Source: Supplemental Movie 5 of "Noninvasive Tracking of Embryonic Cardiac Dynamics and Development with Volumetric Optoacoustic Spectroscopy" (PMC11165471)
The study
The authors image CD-1 mouse embryos inside isoflurane-anaesthetised pregnant mice, through the mother's abdomen, with an optoacoustic system: nanosecond laser pulses are absorbed by tissue and the resulting ultrasound is detected by a spherical array and reconstructed as 3D volumes. They use it to study heart anatomy, motion and blood oxygenation.

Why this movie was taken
It is part of the anatomical and dynamic description of the heart, here at gestational day 16.5. No dye or label is used; illumination is at 800 nm, where signal reflects total haemoglobin (blood), whatever its oxygenation. Colour runs from black through red and yellow to white, apparently with rising signal. Three projections of the volume are shown: transverse (long-axis, top left), sagittal (four-chamber, top right) and coronal (short-axis, bottom left). Chambers and vessels are not labelled. A clock and 1 mm scale bar are at bottom right. Acquired at 25 volumes per second; the clock runs 0.00 to 7.96 s. Breathing and heartbeat of mother and embryo can both move the tissue.

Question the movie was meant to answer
What do the embryonic heart and nearby vessels look like from each direction, and how do their shape, position and signal change over time?

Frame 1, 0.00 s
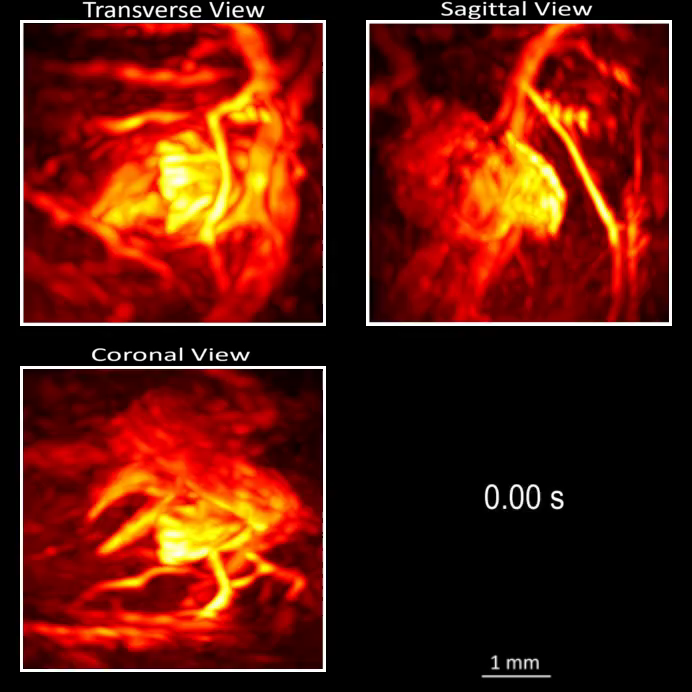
The embryo's heart at day 16.5 is a blood-filled, four-chambered pump. Ultrasound in other mice shows the ventricular septum complete by day 14.5 (PMC3951091), while from general knowledge the foramen ovale and ductus arteriosus still let blood bypass the unused lungs, because the placenta supplies the oxygen. Haemoglobin inside red cells provides all the contrast here, so the chambers and vessels show as pools of blood, while the muscle is seen mostly as gaps between them.

The heart forms a compact mass, roughly 2 mm across in the transverse view, and its blood is unevenly shared. Most signal comes from a core split by darker striations, possibly an atrium with pectinate muscle, although a trabeculated ventricle would look similar. In the coronal view, two thin, tapering pools extend from beside it with a dark band between them; a septum between two ventricles would have this form. In the sagittal view, broad vessels meet the heart at opposite ends, plausibly great arteries or caval veins, while a straight, narrow vessel passes clear of it, perhaps in the chest wall. Weaker signal on one side need not mean less blood, since light fades with depth and projections overlap structures.

One volume cannot show whether the heart is filling or ejecting. The following volumes, 40 ms apart, should separate rhythmic changes in chamber shape and blood content from whole-body shifts caused by breathing.

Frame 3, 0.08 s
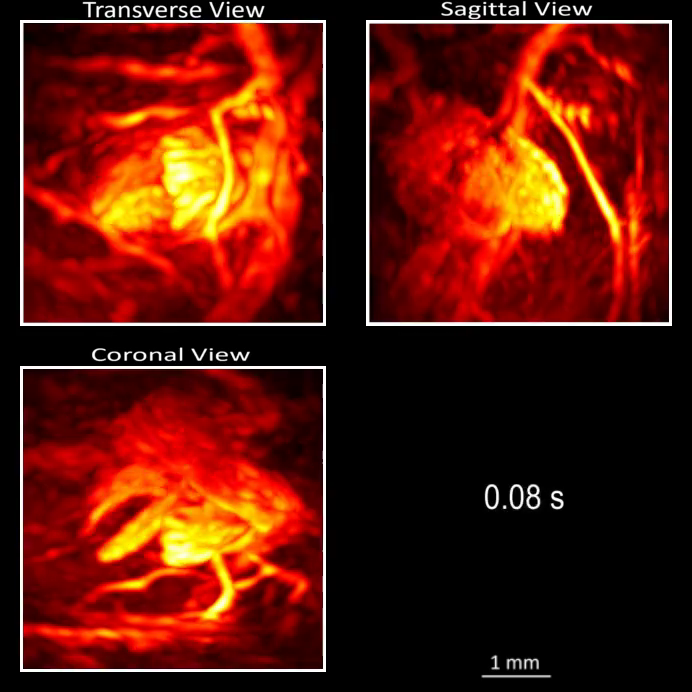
The heart is partway through a beat, and the two pools that look like ventricles are taking in blood. In the coronal view both thicken, the nearer one most clearly, from about 0.2 to 0.34 mm wide, and nearly all of this happens in the second 40 ms. In the transverse view, the same chamber appears as the weaker lobe beside the striated core, which becomes broader and gives a stronger haemoglobin signal.

The core, probably an atrium, stays full while this happens. Blood could be passing through it passively while venous return replaces what leaves, or it may just be starting to contract, with the loss still too small to see in projection; 80 ms cannot separate these. The opposite assignment, an atrium filling beside a ventricle, also remains possible until the core is seen to empty or not.

The heart and nearby vessels together shift by only about 0.06 mm, which cannot account for one part swelling beside another. In other isoflurane-sedated mice, beats between days 12.5 and 17.5 last roughly 270 to 480 ms (PMC3951091), so 80 ms covers only part of one; recoil of the pools would confirm a heartbeat.

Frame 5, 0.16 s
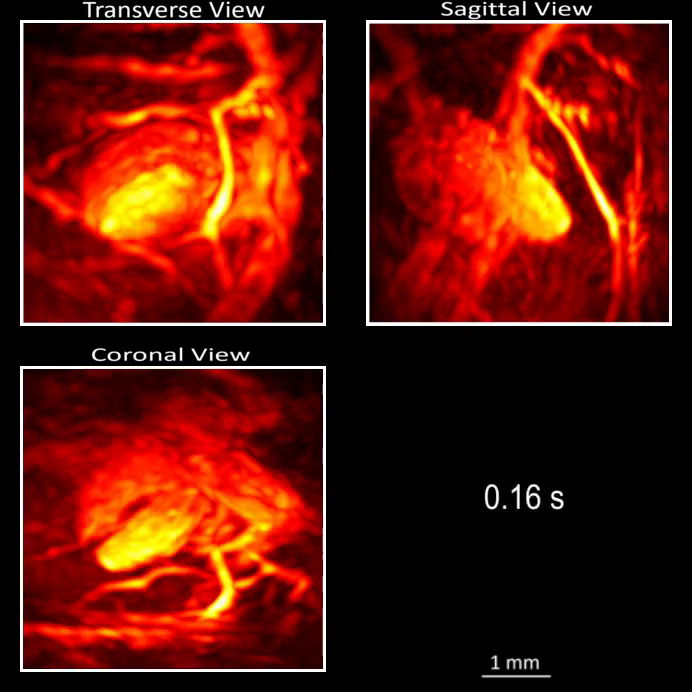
The heart is moving blood from one chamber into others, most likely from a contracting atrium into relaxing ventricles. The striated core, still full at 0.08 s, loses most of its haemoglobin signal within 40 ms and has almost vanished by 0.16 s. Meanwhile the neighbouring lobe swells into a smooth, well-filled oval. In the coronal view both finger-like pools widen, the nearer one to nearly 0.6 mm, and the dark band between them narrows.

This supports the core as an atrium, its striations perhaps pectinate muscle, and the paired fingers as the two ventricles, with the septum as the dark band. Two pools filling together on either side of a muscular partition fit ventricles better than an atrium. In other fetal mice, Doppler ultrasound shows that inflow to both ventricles is fastest during atrial contraction (PMC3951091), which would suit a large gain arriving just as the atrium empties. The reverse assignment, a core ventricle ejecting while an atrium fills, is less likely but not excluded. Nearby vessels stay almost still, so breathing does not explain the exchange.

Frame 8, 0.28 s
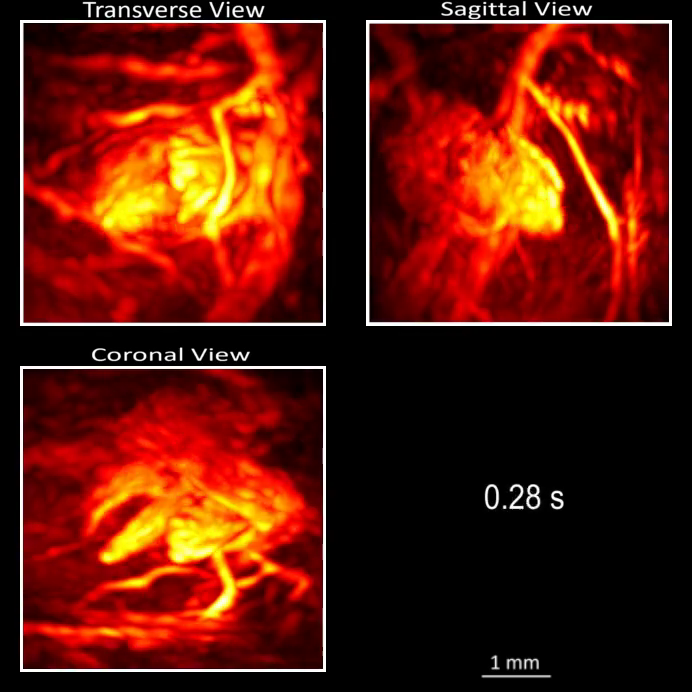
The heart has entered the opposite phase: the ventricles are probably ejecting while the atrium refills. At 0.20 s the ventricles are still broad and the atrium nearly empty. From 0.24 s the paired pools narrow and the dark band between them widens, as a thickening septum would make it, while the atrium regains its lobed, blood-rich shape beside them, strongest by 0.28 s but still short of its signal at 0.08 s.

The tip of the nearer pool hardly moves while its inner end draws back, and the atrium expands into that space. This suggests the ventricles pull the atrioventricular plane toward the apex, which helps draw venous blood in. The recoil confirms a heartbeat and supports the atrial reading of the core. The deeper pool strengthens even as it thins, perhaps because less blood in front of it lets more light through, so signal alone does not measure volume.

The atrium emptied mostly within about 40 ms, but after 80 ms of refilling it is not yet full, consistent with a brisk contraction followed by slower venous inflow.

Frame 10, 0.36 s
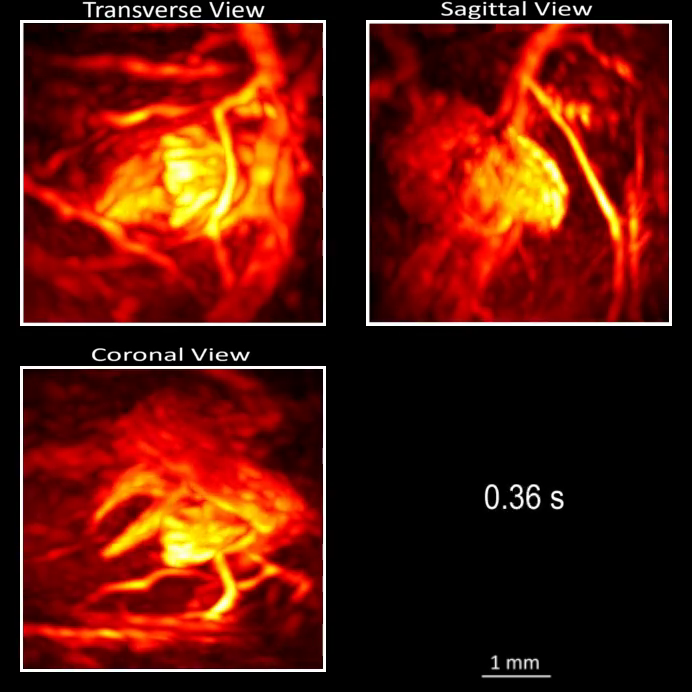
The ventricles have just finished ejecting, and the atrium completes its filling behind what were probably closed atrioventricular valves. Both paired pools become thinner and lose haemoglobin signal, mostly by 0.32 s, when the nearer one is only about 0.2 mm wide, a third of its fullest width. They change little by 0.36 s, as expected at the end of systole and the start of relaxation. Their tips now draw back slightly too, so the chambers shorten as well as narrow. Because the pools shrink and dim together, blood leaving them explains this better than a change in light reaching them.

The atrium continues to expand toward the ventricles, and its blood-rich, striated body gains signal up to 0.36 s. It is storing venous return for the next filling phase. Refilling has run for about 160 ms since 0.20 s, much slower than emptying.

The narrowing began after 0.20 s and took a little over 100 ms, similar to the ejection time, about 40% of the beat, measured by ultrasound in other fetal mice (PMC3951091). The atrium emptied around 0.12 s and has not done so again, so this beat lasts longer than about 0.24 s. Neighbouring vessels remain nearly still.

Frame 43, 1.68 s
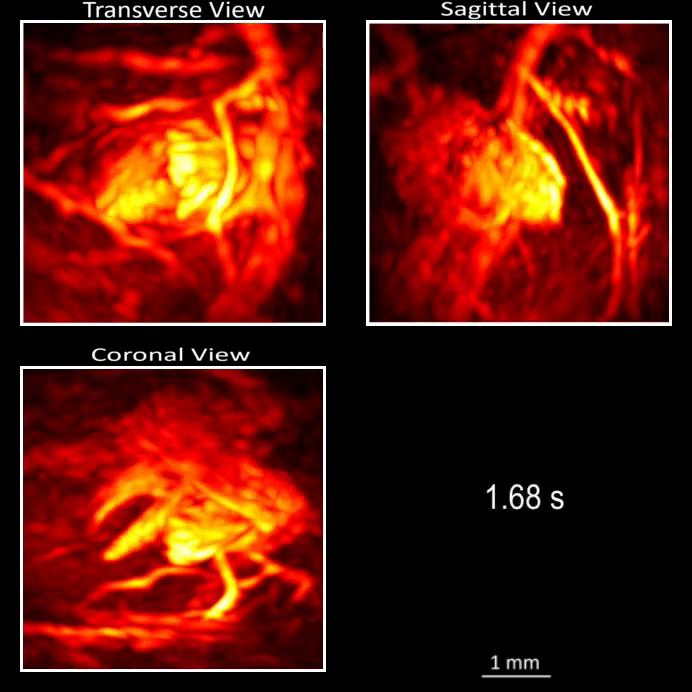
The heart is repeating the same atrium-to-ventricle exchange, now with a measurable rate. Narrow ventricles at 1.32 s return to nearly the same state at 1.68 s, and the emptied atrium seen around 0.16 s recurs near 1.52 s, which fits four beats of about 0.34 s each, or 175 per minute. That lies between the roughly 150 per minute at day 14.5 and 206 to 219 at day 17.5 found by ultrasound under isoflurane (PMC3951091), so this heart is beating at an ordinary rate for its age.

The ventricles stay thin from about 1.36 to 1.44 s while the atrium is full of blood. They are already widening at 1.48 s as the atrium starts to lose signal, and by 1.52 s the atrium has emptied and both ventricles are broad. Ejection follows after 1.56 s as the atrium refills. Little visible filling comes early in relaxation, so it probably depends on atrial contraction.

The tissue also moved. Near 0.92 s heart and vessels were carried together by about 0.27 mm, probably tailward, then slid back over about 0.3 s, settling roughly 0.1 mm beyond where they had been. A maternal breath could do this, or a movement of the embryo. The atrium still emptied on time in the beats around it.

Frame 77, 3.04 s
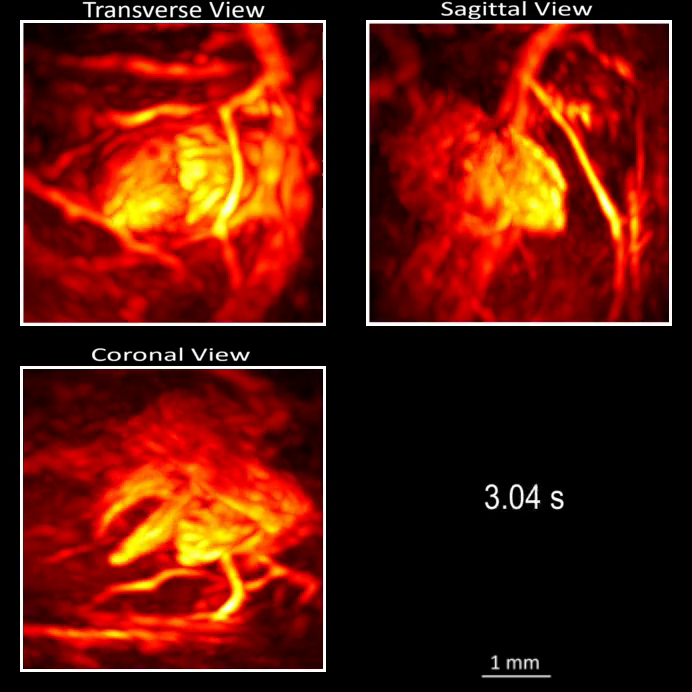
The heart keeps a steady rhythm with one ventricular ejection following atrial emptying, suggesting that conduction from atria to ventricles is intact. The atrium is emptied again by 2.92 s, about four beats after 1.52 s, still close to 0.34 s per beat. At 3.04 s the ventricles are slightly fuller and the atrium less blood-filled than at 1.68 s, which fits a slightly earlier moment in ejection rather than weaker pumping.

From 2.72 to 2.80 s the ventricles stay thin while the atrium gains blood. By 2.88 s the atrium has largely emptied and both ventricles have widened, again placing most visible filling near atrial contraction. Atrial blood starts returning at 2.96 s, while the ventricles are still broad, so refilling begins early in ejection, probably helped by atrial relaxation as well as the pull of the ventricles.

During this beat the whole field was again carried about 0.3 mm, probably tailward, peaking at 2.88 s, about 2 s after the previous shift. Heart and vessels moved together, and at 3.04 s they were still returning, about 0.1 mm from their places at 1.68 s. A maternal breath is plausible. The chambers kept their timing and layout, so the shift carried the heart without disturbing its beat.

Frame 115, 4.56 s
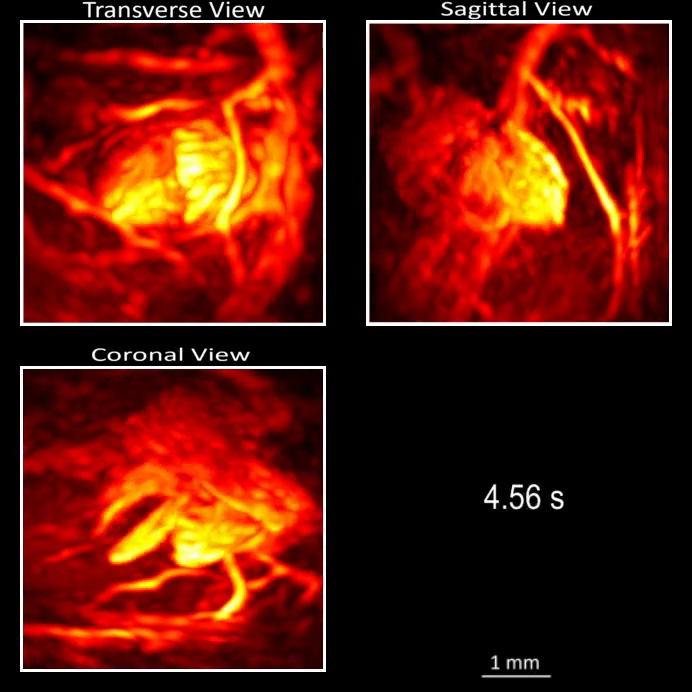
The heart is at the end of ventricular relaxation, with a blood-filled atrium probably just starting, or about to start, its contraction. That is a later phase than at 3.04 s, so the fuller atrium now does not mean that venous return has increased. The rhythm holds: the atrium empties again at 4.28 s, about four beats after 2.92 s, or 0.34 s per beat.

The latest beat separates the steps well. The atrium discharges between 4.20 and 4.28 s as both ventricles broaden. The ventricles are partly narrowed by 4.40 s and thinnest near 4.48 s, when the atrium has refilled. By 4.56 s the nearer ventricle has thickened slightly while the atrium is still full, much as at 4.20 s. This small gain could be passive filling through open atrioventricular valves or the first effect of atrial contraction; 40 ms sampling cannot tell. Either way, the large gain still comes as the atrium empties.

The heart and its vessels were carried together once more, by about 0.33 mm with a peak at 4.04 s, only 1.2 s after the previous shift. They then settled within about 0.1 mm of their places at 3.04 s, with no change in layout. The uneven spacing and the undisturbed beat show that this motion is not driven by the heart.

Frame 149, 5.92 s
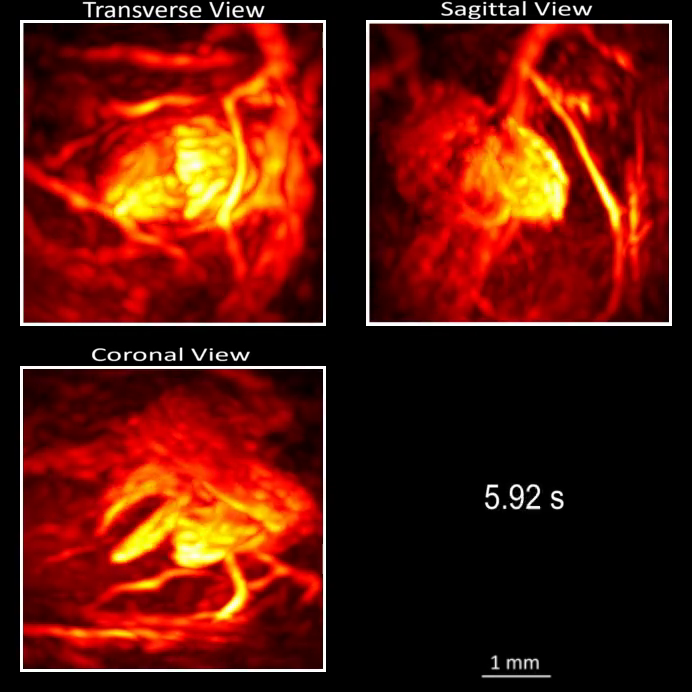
The heart is again in late ventricular relaxation, at almost the same phase as at 4.56 s, and its pumping has not measurably changed. Atrial emptying recurs at 5.64 s, 1.36 s after the emptying at 4.28 s, so four beats still average 0.34 s. Chamber layout is unchanged, and the heart and neighbouring vessels stay within about 0.1 mm, with no brief tissue shift since 4.56 s.

The latest beats bear on the question left open at 4.56 s. Between 5.84 and 5.92 s the nearer ventricle thickens from about 0.22 to 0.36 mm while the atrium stays full. In the beat before, it was thin from 5.48 to 5.56 s, then nearly doubled in width by 5.60 s with the atrium only beginning to lose blood, and was fullest by 5.64 to 5.68 s, when the atrium had emptied. The early gain therefore comes after a pause at the thinnest state and runs straight into the main surge. That fits the onset of atrial contraction at least as well as passive filling, though flow itself is not visible.

Both ventricles then stay broad at 5.68 s before narrowing by 5.76 s. This pause probably covers the atrioventricular conduction delay and the time the ventricles need to raise pressure enough to open the outflow valves; neither can be seen here directly.

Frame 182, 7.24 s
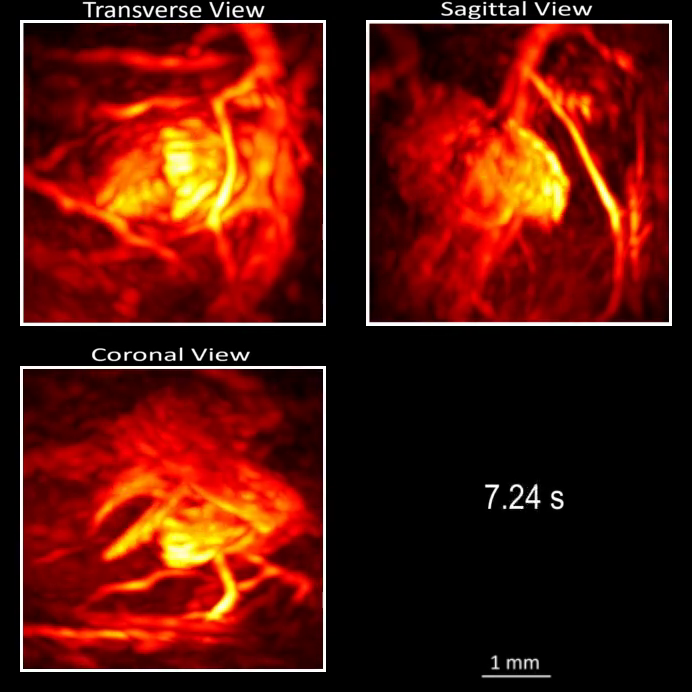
The heart is in early to mid ventricular relaxation, one volume earlier in the beat than at 5.92 s, so its thinner ventricles do not mean weaker pumping. Atrial emptying returns at 7.00 s, again 1.36 s after the last reference. Sixteen beats since 1.52 s average 0.34 s, or about 175 per minute, with no detectable drift.

The latest beat repeats the sequence. The nearer ventricle thickens by 6.96 s while the atrium is still full, then fills further as the atrium empties by 7.00 s. The ventricles stay broad at 7.04 s and are thin by 7.20 s as the atrium refills. The recurring early gain could be the onset of atrial contraction or passive filling.

Two kinds of tissue movement occur. The whole field was carried about 0.3 mm, probably tailward, peaking at 6.16 s, and returned over about 0.3 to 0.4 s, like the earlier brief shifts. Separately, heart and adjoining vessels now lie about 0.15 mm further toward the ventricular tips. This was a gradual slide, about half complete by 6.88 s and continuing through the latest beat, so the embryo probably settled slowly rather than in one step. Neither movement changed the rhythm or chamber layout.

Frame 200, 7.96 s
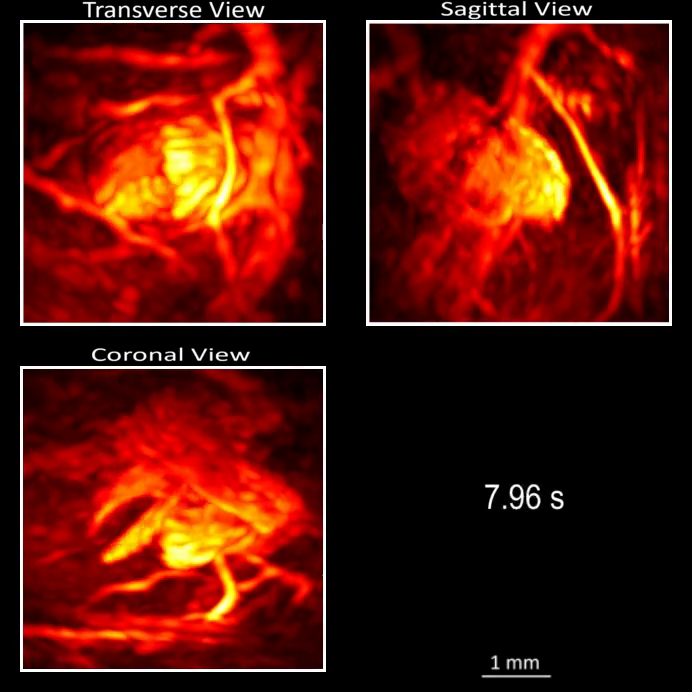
The heart completes two more beats and ends in mid to late ventricular relaxation, about one volume later in its cycle than at 7.24 s, so the slightly thicker nearer ventricle does not mean stronger filling. Atrial emptying recurs at 7.68 s, 0.68 s after 7.00 s, so the rate remains about 175 per minute.

The last beat shows the pumping order clearly. The nearer ventricle gains a little blood by 7.64 s while the atrium is full, then both ventricles broaden sharply as the atrium empties by 7.68 s. They are fullest at 7.72 s. By 7.76 s the nearer ventricle loses haemoglobin signal before narrowing much, probably as ejection begins. The ventricles are thin by 7.88 s, with the atrium largely refilled.

The heart and its neighbouring vessels end within about 0.05 mm of their places at 7.24 s, and no further brief shift occurs, so the gradual slide toward the ventricular tips has stopped. Over these 8 s the heart shows regular, repeating pumping without lasting change in chamber layout.

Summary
The embryonic heart pumps regularly throughout, with haemoglobin showing blood leaving one chamber as others fill. A striated core, probably an atrium, empties by 0.16 s while two pools, probably the ventricles, widen. From 0.24 s the pools narrow as the atrium refills. In each beat the nearer pool swings between about 0.2 and 0.6 mm in width. Most visible filling comes late, around atrial emptying, clearly so at 1.52, 4.28 and 7.68 s. Twenty-three successive atrial emptyings give a steady beat of about 0.34 s, or 175 per minute, ordinary for this age under isoflurane (PMC3951091).

Four brief tissue shifts, peaking at 0.92, 2.88, 4.04 and 6.16 s, carried the whole field about 0.3 mm, probably tailward, and reversed within about half a second. The beat continued through them at the same rate. The embryo also drifted: by 5.92 s it lay about 0.2 mm from its starting place, away from the ventricular tips, and by 7.3 s it had gradually slid most of the way back along that axis. Along the line of the brief shifts it ended about 0.24 mm headward of its start.

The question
The movie answers this partly: motion clearly, anatomy less so. The transverse view shows the striated atrium beside a ventricular lobe; the coronal view separates two ventricular pools across a probable septum, whose dark band reaches about 0.37 mm at end-ejection, close to the 0.39 mm systolic septum measured by ultrasound at day 17.5 (PMC3951091); the sagittal view shows a rounded blood mass joined to broad vessels, with a straight vessel apart from it. Volumes at 0.08–0.28 s show the exchange of shape and signal, and 1.68 and 5.92 s show it recurring. Chamber and vessel identities remain inferred, and valves and flow direction are invisible. Overlap and light loss with depth prevent signal from measuring blood volume directly.

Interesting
After ejection the nearer ventricle stays thin for about 60–80 ms, then widens in one continuous surge that begins some 50 ms before the atrial signal drops. Nearly half of the widening precedes that drop, so the early part may be atrial contraction not yet visible in projection, or passive filling. Other fetal mice show ventricular inflow dominated by atrial contraction (PMC3951091), which favours the first. I am fairly confident of the timing, less of the cause, and muscle stiffness is only one possibility. Doppler inflow recorded with a fetal ECG would test it.

The inner end of the nearer pool draws back during ejection while its tip moves 0.1 mm or less, and the atrial edge advances about 0.15–0.3 mm into the space. The ventricles may pull the atrioventricular plane toward the apex and so draw in venous blood. I am moderately unsure, because projections overlap chambers. Tracking the plane in the full volumes alongside caval flow would test this.

The four brief shifts come at uneven intervals of about 1.2–2.1 s and fall at different points in the heartbeat. Heart, vessels and surrounding faint tissue all moved by the same amount, within about 0.05 mm, so the embryo was carried as a whole. This favours maternal breathing over fetal breathing, although the pace is slow for a mouse and a body movement is possible. Recording maternal respiration while tracking maternal tissue would separate them.

